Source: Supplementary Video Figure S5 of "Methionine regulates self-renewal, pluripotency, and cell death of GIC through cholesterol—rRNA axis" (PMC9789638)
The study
The authors culture human glioma-initiating cell lines, established from patients' surgical tissue, in complete medium, in medium lacking methionine, or with chemical inhibitors, and compare the cells' behaviour, gene expression and DNA methylation.

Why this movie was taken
It follows living cells of one line, MZGC4, under three conditions side by side. Top left: control. Top right: simvastatin 30 µM, a statin that inhibits HMGCR, an enzyme of cholesterol synthesis. Bottom left: methionine depletion. Bottom right: not a culture; it holds explanatory text at the start and is black at the end. The same amount of cells was plated on laminin-coated 96-well plates, the medium was replaced with treated medium on day 1, and imaging was done with an Incucyte. Images are greyscale; no fluorescent marker is described. Printed clocks run from day 0, 0:00 to day 7, 15:00; whether day 0 is plating or the medium change is not clear. Scale bar 200 µm; each field about 0.92 x 0.48 mm.

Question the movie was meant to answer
How do the number, shape, movement, grouping and survival of the cells compare over time among the three conditions?

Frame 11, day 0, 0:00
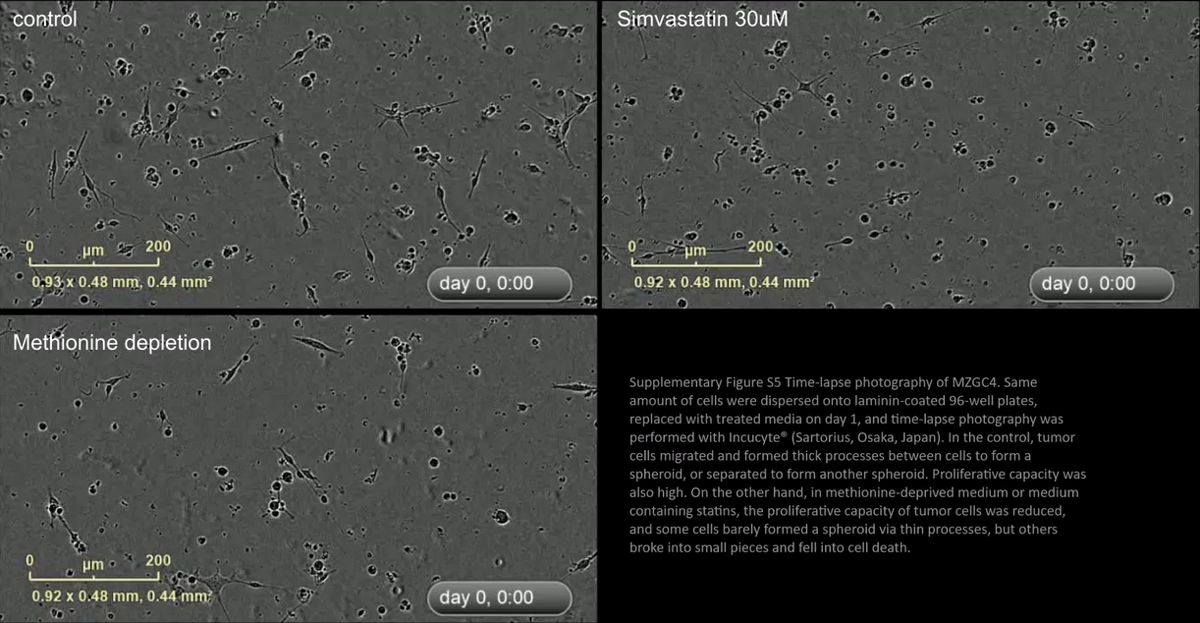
These are glioma-initiating cells, stem-like tumour cells from a patient, settling on laminin. In related glioma stem cells, integrins such as α6β1 grip laminin, and actin and microtubules then drive out the long processes used for crawling; cell-cell adhesion competes with that grip and can draw cells into spheroids. The experiment stresses this system in two ways. Methionine supplies protein synthesis and S-adenosylmethionine, the methyl donor for DNA and histones. Simvastatin blocks HMGCR, cutting off cholesterol and also the isoprenoids that anchor Rho-family GTPases to membranes, so it could affect shape and movement as well as growth.

At clock zero the cells are sparse and only partly attached in all three wells. Many are still round, single or in clumps of a few cells, while others have spread into spindles with one or two tapering processes, some reaching neighbours. No large spheroids exist yet. The small particles between cells are probably debris from dissociation or early death, already present in every well. The control field holds more spread cells than the other two, but one small field cannot separate uneven seeding from an early treatment effect, especially as the clock's zero is undefined. Later counts should therefore be judged against each well's own start.

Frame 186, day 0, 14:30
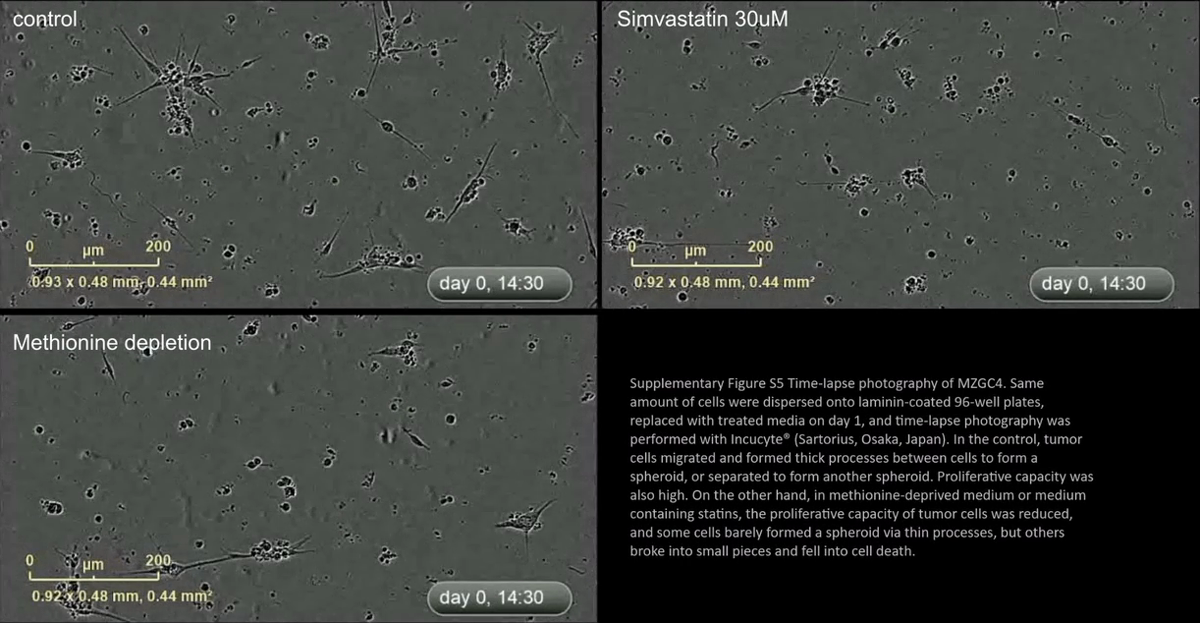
The cells are gathering into clusters in all three wells, mainly by crawling and pulling together rather than by dividing. Cells that were scattered at the start have merged within hours, and the open laminin between groups has widened. Human glioma-initiating cells usually take more than a day to double, so growth alone could not build these groups so quickly.

The control has gone furthest. From about 7:30 onward, neighbouring cells converged into a cluster of perhaps twenty or more, which now sends long processes outward in many directions. These processes probably grip laminin and neighbouring cells, while actomyosin tension draws the bodies together and cadherins hold them.

Simvastatin-treated cells form smaller groups with a few long, thin processes, and methionine-depleted cells gather in small clumps and along one long process. Motility and adhesion therefore still work in both: prenylated GTPases and methionine pools may not yet be exhausted, or treatment may not have begun. The smaller clusters could simply reflect sparser starting fields. No wave of death is visible.

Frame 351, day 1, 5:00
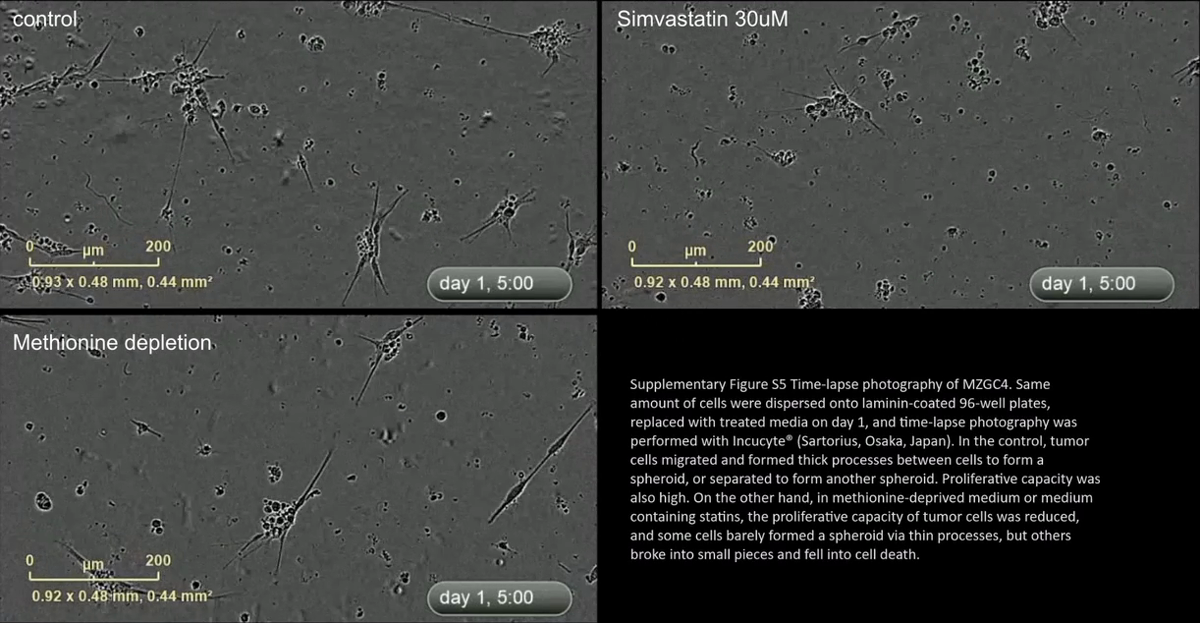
The clusters are behaving as moving, contractile units that take in neighbours, re-aim their processes and pull on one another. In the control, the large cluster gathers in its outward processes and, between about 22:30 and day 1, 1:00, joins a group to one side through a long cable, which cells still line at day 1, 5:00. Bundled processes probably serve both as tracks for crawling and as tension lines pulled by actomyosin. Elsewhere, spindle cells draw together into new, firmly anchored groups.

Methionine-depleted cells still do this: the cells strung along one process round up into a compact cluster, let go of the long link after about 22:00, and put out several stout arms. Their adhesion and force generation are clearly not yet limited by methionine.

Simvastatin-treated groups also merge and shift, but their arms are mostly shorter and many cells stay round. Early loss of prenylated Rho GTPases could explain this, as could the sparse start. Neither clear growth nor mass death is visible in any well.

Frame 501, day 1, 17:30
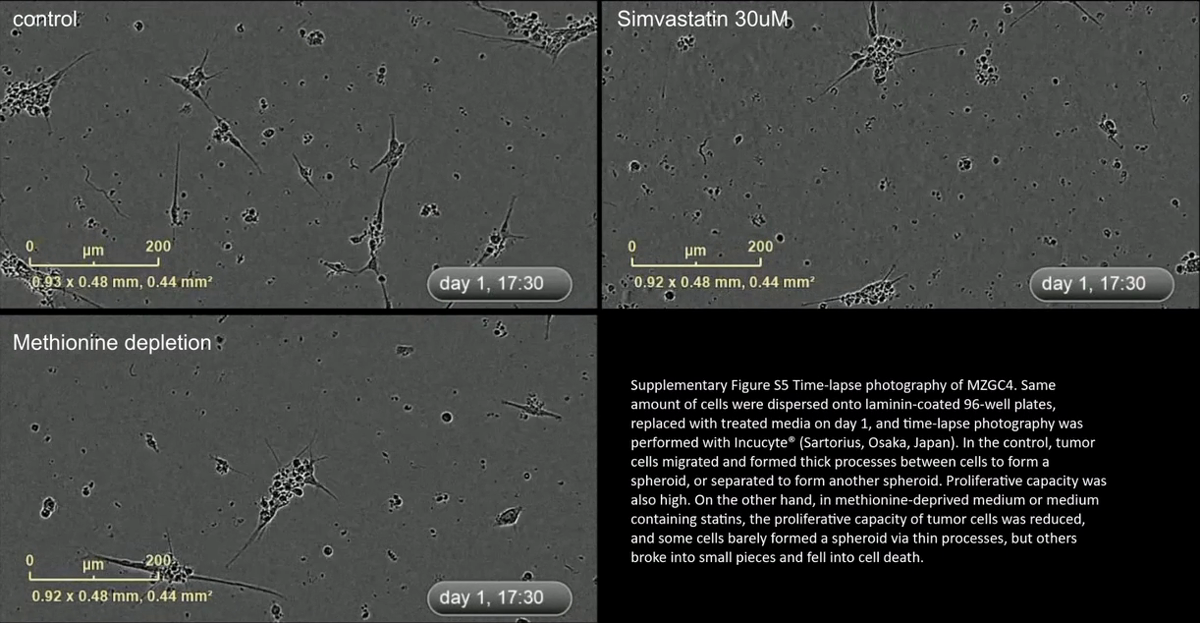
The clusters are now remodelling both ways: groups fuse, and in the control one also comes apart. Most control cells appear to travel along the cable into the neighbouring group, which compacts, while a few spindle cells break away and stay behind as small, process-linked groups. Probably cable tension and laminin grip outpull cell-cell adhesion at the weakest link.

In the methionine-depleted well, two groups approach over roughly 200 µm, are bridged by a process at about 13:00, and form one elongated cluster by 15:30, which then thickens. Crawling, contraction and adhesion thus still work, perhaps because existing proteins and recycled methionine suffice.

Simvastatin-treated cells also fuse two groups by about 11:00, and the merged cluster then extends long, thin arms. This weakens my earlier suggestion of early Rho failure; existing prenylated GTPases may still serve. Small clumps of round cells nearby remain unspread. Larger clusters here reflect merging and entry from outside the field, so growth cannot be judged, and no mass death is visible.

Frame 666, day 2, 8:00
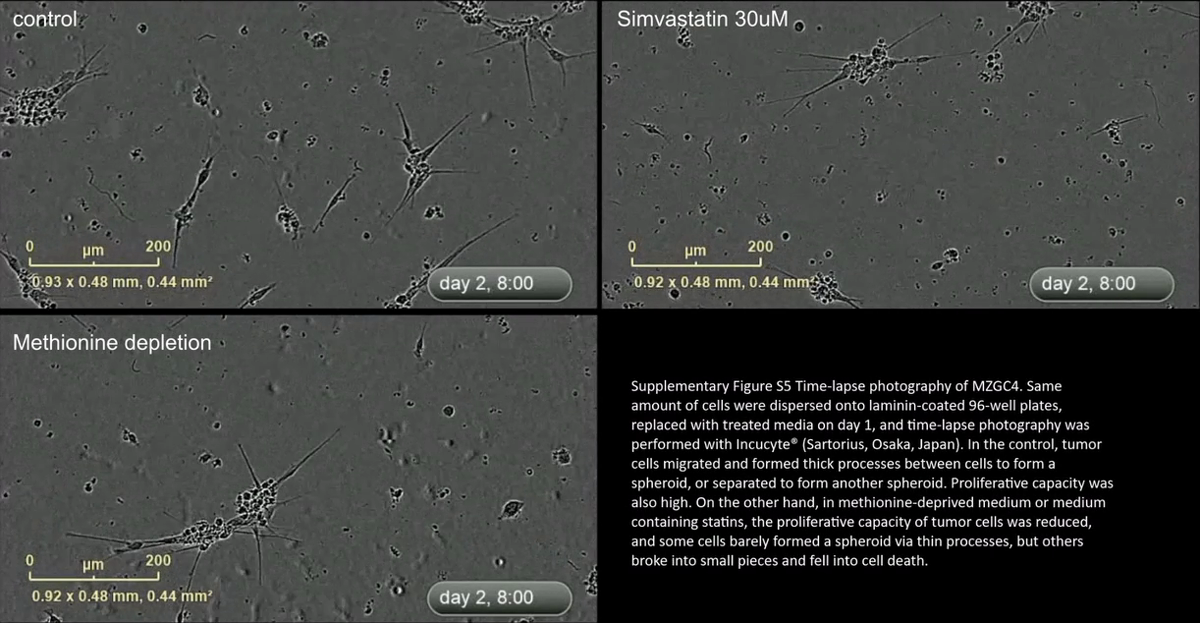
Methionine-depleted cells show the clearest sign that the processes work as tracks and tension lines. The compact cluster and a second group below it, each anchored by long arms, become bridged by about 22:30, and the link then thickens as cells line it. From day 2, 1:00 to 5:30 a round body near the far end of one arm seems to move inward along it, while the lower group draws toward the upper cluster, which stays put on its radiating arms. Unequal laminin grip probably decides which side moves. Methionine loss still does not visibly block actomyosin pulling or adhesion.

In the control, small groups stretch, touch and part within a few hours, ending as a many-armed star and separate spindle groups.

The simvastatin-treated cluster elongates along thin arms toward another group that has entered the field, so protrusion persists, though many isolated cells remain round. No well shows mass death, and this regrouping still prevents judging proliferation.

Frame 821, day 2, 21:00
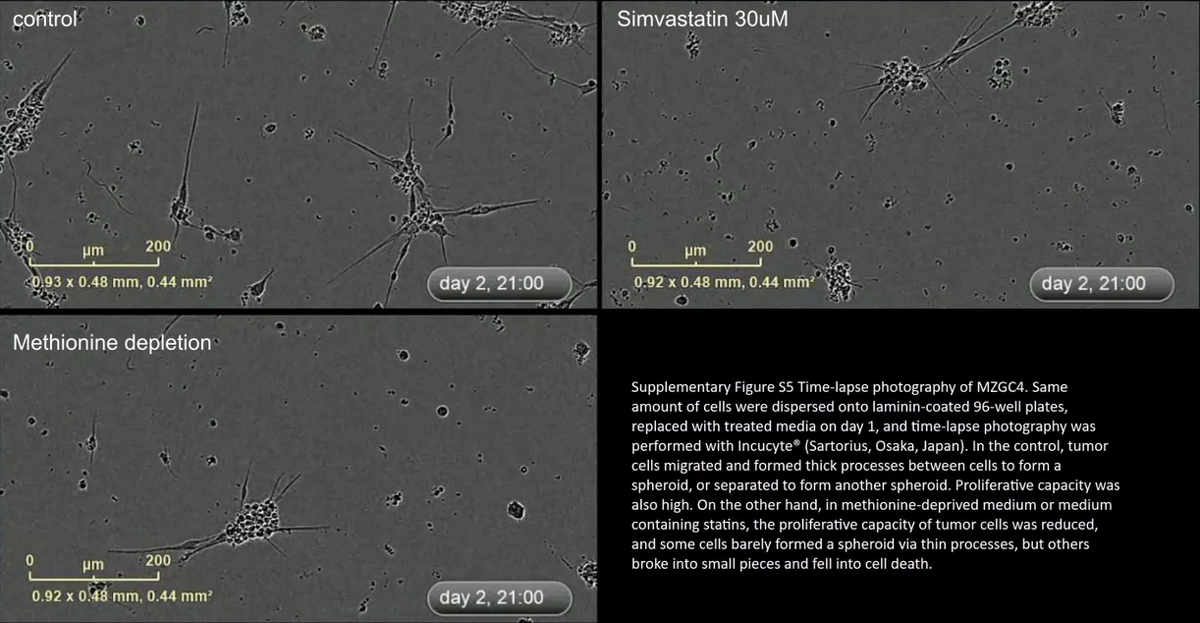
The cells are consolidating: neighbouring groups fuse, and adhesion and tension then reshape the product. In the control, a second process-bearing group extends toward the star-shaped cluster. They are closely linked by about 18:30 and form one two-lobed group by 21:00. Cell bodies sit out along its long arms, so these are probably routes for crawling as well as anchors.

The methionine-depleted pair, linked earlier, shortens into one compact cluster by about 14:30, losing its longest upper arm but later extending others. Actomyosin contraction and cadherin-type adhesion therefore still work, though few other attached cells remain in view to recruit.

Under simvastatin, a small rounded clump approaches the lower cluster, spreads with processes on both sides around 14:30, and seems absorbed by 16:30. Round cells there are thus not all immobile or dying, as my notes may have implied. A separate spindle group makes the same point: it rounds up by about 9:30 but puts out short processes again by 16:30, so rounding there was a passing change of shape rather than death. Meanwhile the upper cluster becomes cabled to its neighbour. Mass death is still not evident, and growth cannot be separated from merging.

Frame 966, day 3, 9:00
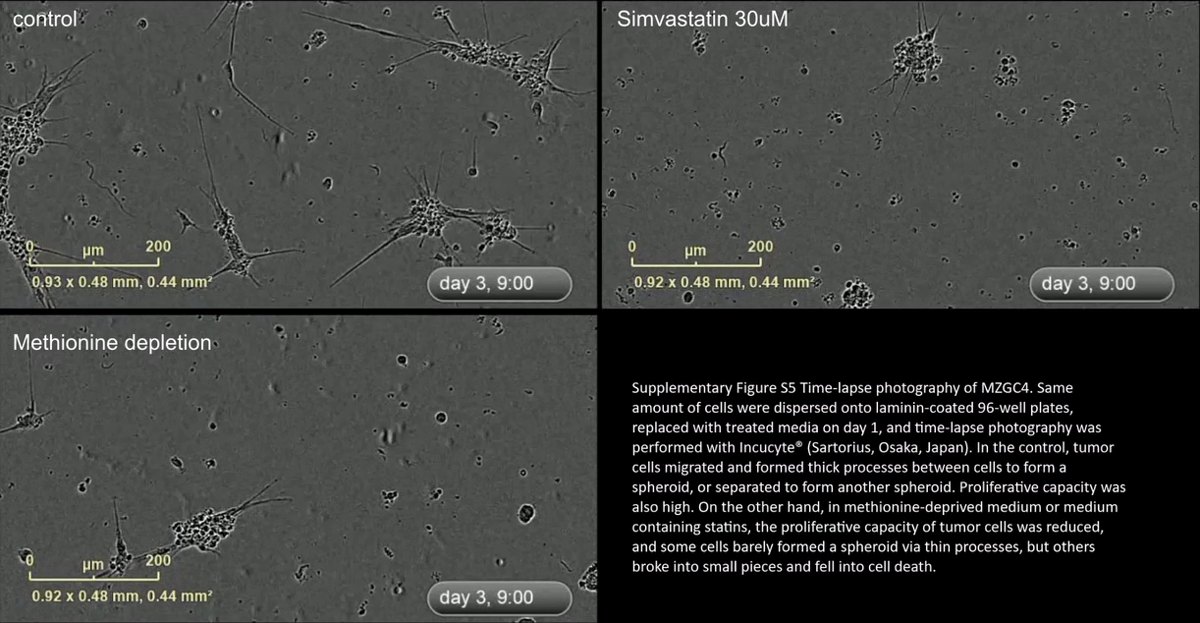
Simvastatin-treated cells go on merging and moving as clusters, but end this interval with only short arms on the laminin. The upper cluster travels along its cable to the neighbouring group, reaching the field edge by day 3, 4:30. The probable merged product still holds on with arms of about 100 µm at 6:00, then moves inward by roughly 90 µm within an hour and lies as a compact cluster with short, fine processes from 7:00. The lower cluster keeps a few processes until about 7:00 and is round and nearly armless by 9:00. Loss of prenylated Rac and Cdc42 could limit protrusion while cell-cell adhesion persists, but toxicity or rounding after fusion could look similar, and a few hours cannot show whether the loss lasts.

Control cells keep remodelling on long arms: a spindle group contacts a smaller one by 7:00 and largely joins it by 9:00, while the star becomes a cluster bridged to a smaller group.

Methionine-depleted cells still migrate. One spindle cell crawls out along the cluster's arm and appears separate by 2:30, and another enters, reaching a round clump by 7:00. Their main cluster does not clearly enlarge, but cell exit prevents judging proliferation.

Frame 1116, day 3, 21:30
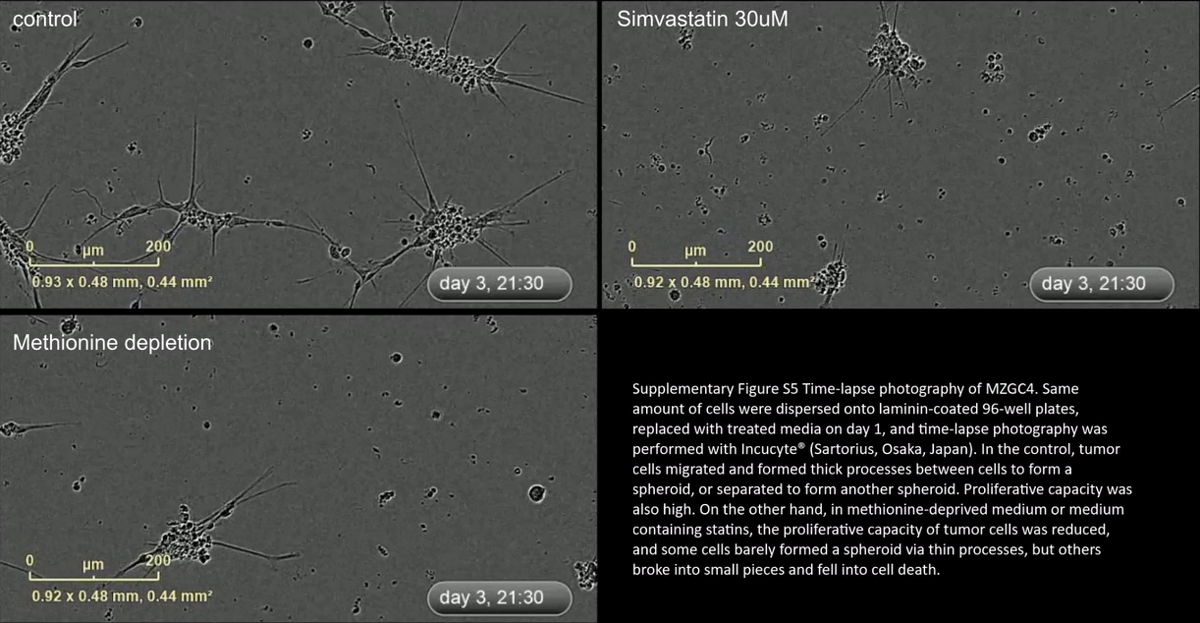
Control cells show both merging and long-range linking. The star-shaped cluster and its smaller partner contract into one body by about 13:00, then rebuild a crown of long arms. A lone spindle crossing the open laminin resolves into two cells by about 16:30; one crawls back up while the other goes down and by 19:00 sends its process to the chain forming between this cluster and the group to its left. They could be daughters of a division, but no rounding beforehand shows it, and two cells travelling in tandem would look the same. By 21:30 cells line the chain and the left group has stretched along it, probably under shared tension.

Simvastatin-treated cells regain some reach: the upper cluster extends thin arms, and the lower one moves inward and puts out short processes. Residual prenylated GTPases may still support protrusion, though arms remain finer than in the control.

The methionine-depleted cluster takes its small neighbour onto its lower arm by about 13:00. It then extends a new arm to two small round bodies that had lain still nearby; by about 21:00 they are gone from that spot and round bodies sit against the cluster, so its processes still pull. It does not clearly enlarge. No well shows mass death.

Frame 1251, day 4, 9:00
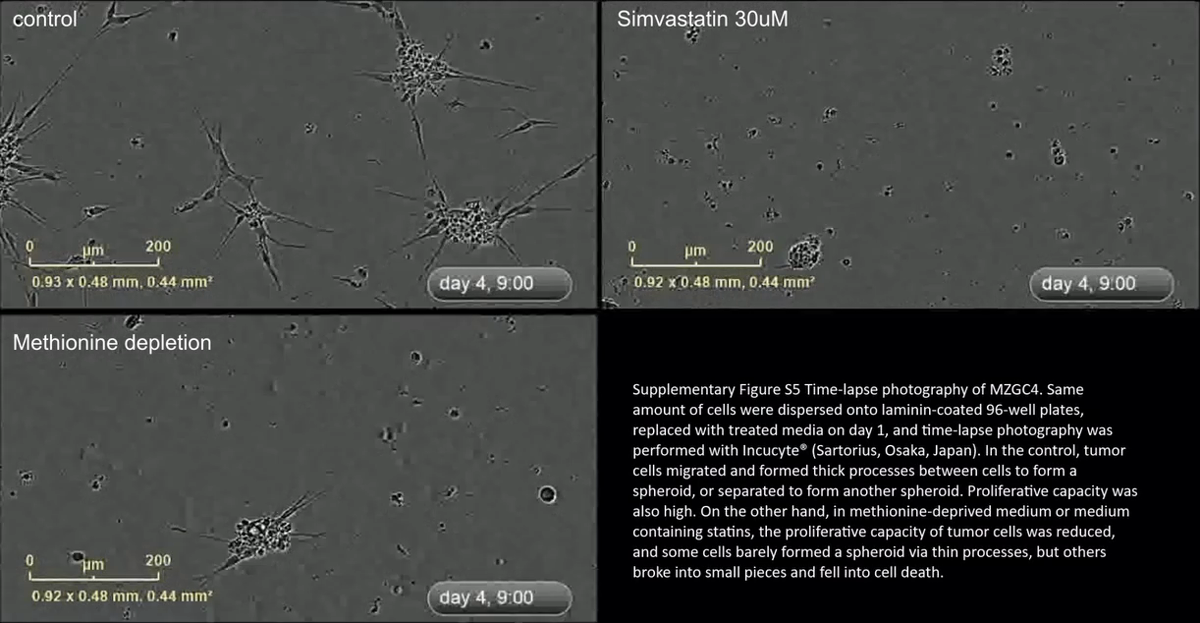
Control cells break one long-range link and build another, which shows that these bridges are temporary. The cells on the chain let go of the right-hand cluster by about 23:00 and of the left group by day 4, 3:30, probably because tension exceeded adhesion at the ends. The freed left group re-forms as branching, process-linked spindle cells. Meanwhile the elongated upper cluster contracts into a rounder body, and by 5:30 its long downward arm nearly spans the gap to the cluster below.

The methionine-depleted cluster moves about 75 µm toward its former leading arms, which shorten as the body advances, then grows a trailing arm. Integrin grip ahead and actomyosin contraction probably drive this. Its size changes little, while many isolated round bodies nearby stay put and may be dead or arrested.

The upper simvastatin-treated cluster has almost left the field by about 5:30, still carrying thin arms, so its disappearance is not evidence of death. Another group reaches in from the side with a long, thin arm and withdraws again. The lower cluster ends compact and almost armless, so its regained reach was brief; failing Rho-GTPase prenylation remains plausible there.

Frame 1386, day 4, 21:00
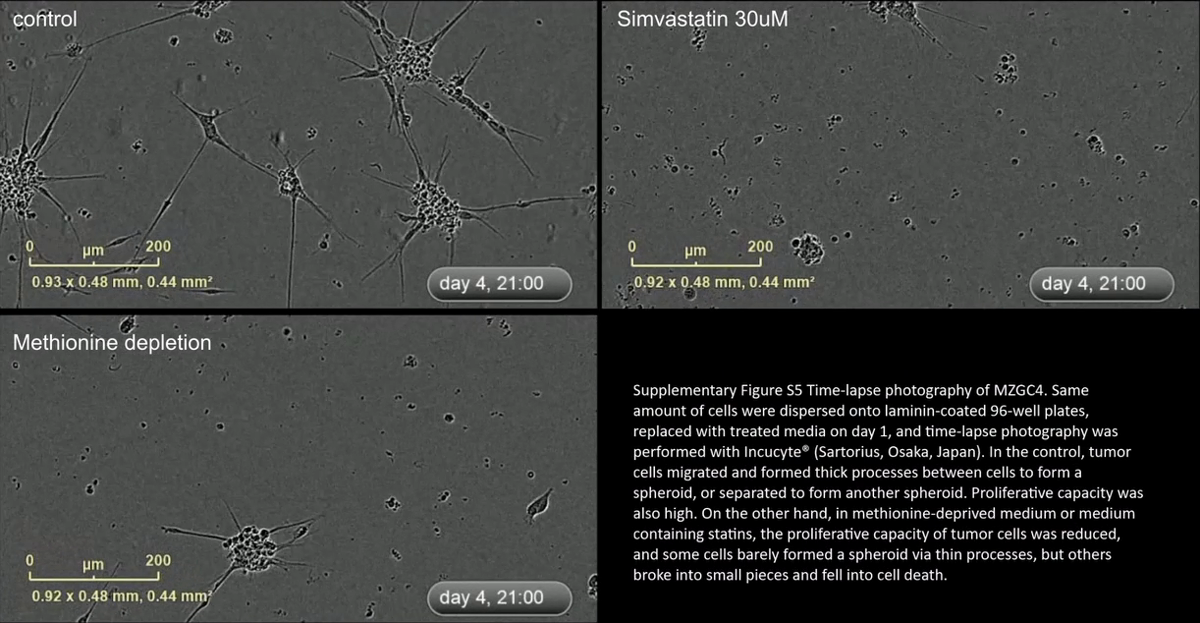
Control cells make, lose and remake a bridge between their two large clusters, so the link depends on both grip and tension. The upper cluster's downward arm, carrying a cell body, meets the lower cluster's processes by 11:00. It is gone by 13:30, then a new arm spans the gap by 17:00 and thickens with cells by 21:00. Meanwhile a lone spindle cell crawls in and links to the upper cluster by 13:30. Cells then line this link into a long strand, probably leaving the cluster along it. A large cluster also enters from the left, so migration still confounds growth.

The methionine-depleted cluster re-aims its arms without clear enlargement. Nearby, where a round body sat, a spindle cell appears by 13:30. If it is the same cell, it was neither dead nor permanently arrested, as I had suggested for such bodies.

The lower simvastatin-treated cluster stays compact and almost armless, but a group with thin processes appears at the top edge by 21:00, perhaps the one that left. Failure of protrusion is therefore not uniform.

